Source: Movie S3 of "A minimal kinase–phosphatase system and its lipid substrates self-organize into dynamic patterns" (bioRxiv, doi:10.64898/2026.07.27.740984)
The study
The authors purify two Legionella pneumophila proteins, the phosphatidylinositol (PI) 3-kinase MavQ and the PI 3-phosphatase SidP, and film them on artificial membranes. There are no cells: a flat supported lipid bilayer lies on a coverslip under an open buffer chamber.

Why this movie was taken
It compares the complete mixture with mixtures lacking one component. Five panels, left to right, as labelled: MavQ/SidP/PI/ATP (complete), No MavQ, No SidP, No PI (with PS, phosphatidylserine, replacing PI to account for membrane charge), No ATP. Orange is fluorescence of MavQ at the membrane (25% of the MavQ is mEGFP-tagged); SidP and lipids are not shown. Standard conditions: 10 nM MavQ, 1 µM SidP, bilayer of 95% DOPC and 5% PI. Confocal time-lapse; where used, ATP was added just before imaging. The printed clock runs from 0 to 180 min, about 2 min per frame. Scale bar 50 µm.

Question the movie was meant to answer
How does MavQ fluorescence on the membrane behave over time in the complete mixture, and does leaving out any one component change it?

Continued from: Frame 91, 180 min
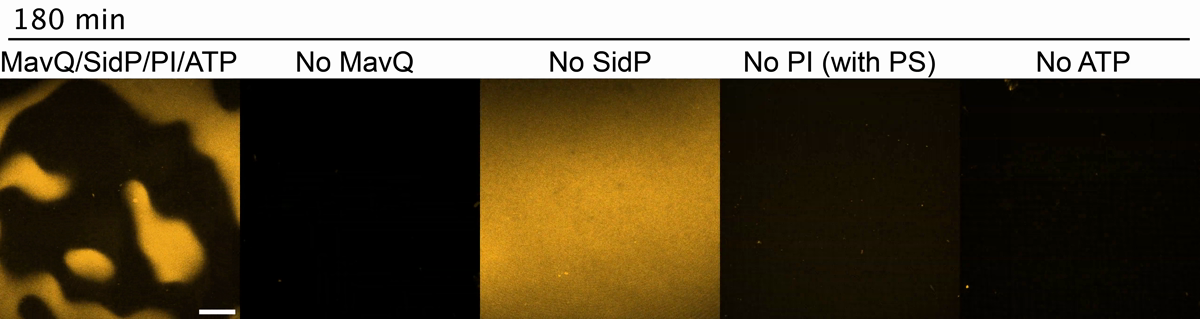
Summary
MavQ uses ATP to convert PI to PI3P, and SidP converts it back. Earlier work showed that MavQ binds PI3P, so recruitment probably reinforces itself until SidP clears the product. In the complete mixture, faint MavQ patches were gone by 4 min. A fast front entered at about 6 min and left separate domains across the field by 20 min. These joined into bands mostly 20-30 µm wide by 48 min, which travelled with a diffuse leading side and a sharp trailing side past specks that stayed put. MavQ therefore probably exchanges on and off the membrane rather than being carried along. Bands fused, broke, refilled holes and lost free ends. The waves slowed throughout: typical edges moved 4-5 µm per minute before 50 min, about 3.5 at 80, about 2 by 140 and about 1.5 at the end. Waves crossed one spot every 11-13 min early and about every 20 min later; after 128 min no full wave reached it until the end. By 180 min MavQ formed fewer, thicker domains, still moving. Neither SidP nor lipid was shown.

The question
In the complete mixture, MavQ forms travelling, remodelling waves from about 8 min to the end (78, 102, 124 and 180 min frames). Each omission abolishes them. Without SidP, MavQ rises evenly and without plateau, about sevenfold by 180 min, and its shading is only fixed illumination. It stays faint and constant without PI, despite PS, and nearly absent without ATP. The movie answers clearly that MavQ waves need SidP, PI and ATP under these conditions, though each condition is one field. The No MavQ panel is only partly informative: it contains no fluorophore, so its darkness sets the background and cannot show whether lipid or SidP still patterns. The mechanism, PI3P feedback opposed by SidP, remains inferred.

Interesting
1. Slowing and broadening under a MavQ ceiling. Typical band width rises from about 20 µm (half height) before 80 min to over 30 by 180 min, with large domains 45-75 µm across, while speed falls threefold. Total membrane MavQ is flat after about 100 min and its covered area does not grow, whereas MavQ without SidP keeps rising. So SidP caps loading, and further loading does not explain the late broadening: the pattern coarsens into fewer domains. In a companion movie, a bilayer kept dark for 180 min also shows broad domains, so light damage is unlikely. Falling ATP or SidP activity is a guess. Test: add ATP or SidP late.

2. Reversed wave shape. At fixed points MavQ rises over about 6-7 min and falls over about 4, whereas many excitable waves have steep fronts. In a companion movie SidP rides in the same bands but is relatively scarce at the diffuse leading side, so its share rises toward the rear. Clearance from within, once SidP catches up, would fit. The shape is clear, the cause a guess. Test: vary SidP and measure the trailing edge.

3. Two speeds. The first front moved at about 30-35 µm per minute, slowing to about 20 by 14 min, still several times faster than later bands. It may be a phase wave across membrane already primed by MavQ. Moderately sure, given 2 min sampling. Test: see whether it crosses scratched diffusion barriers, with faster imaging.

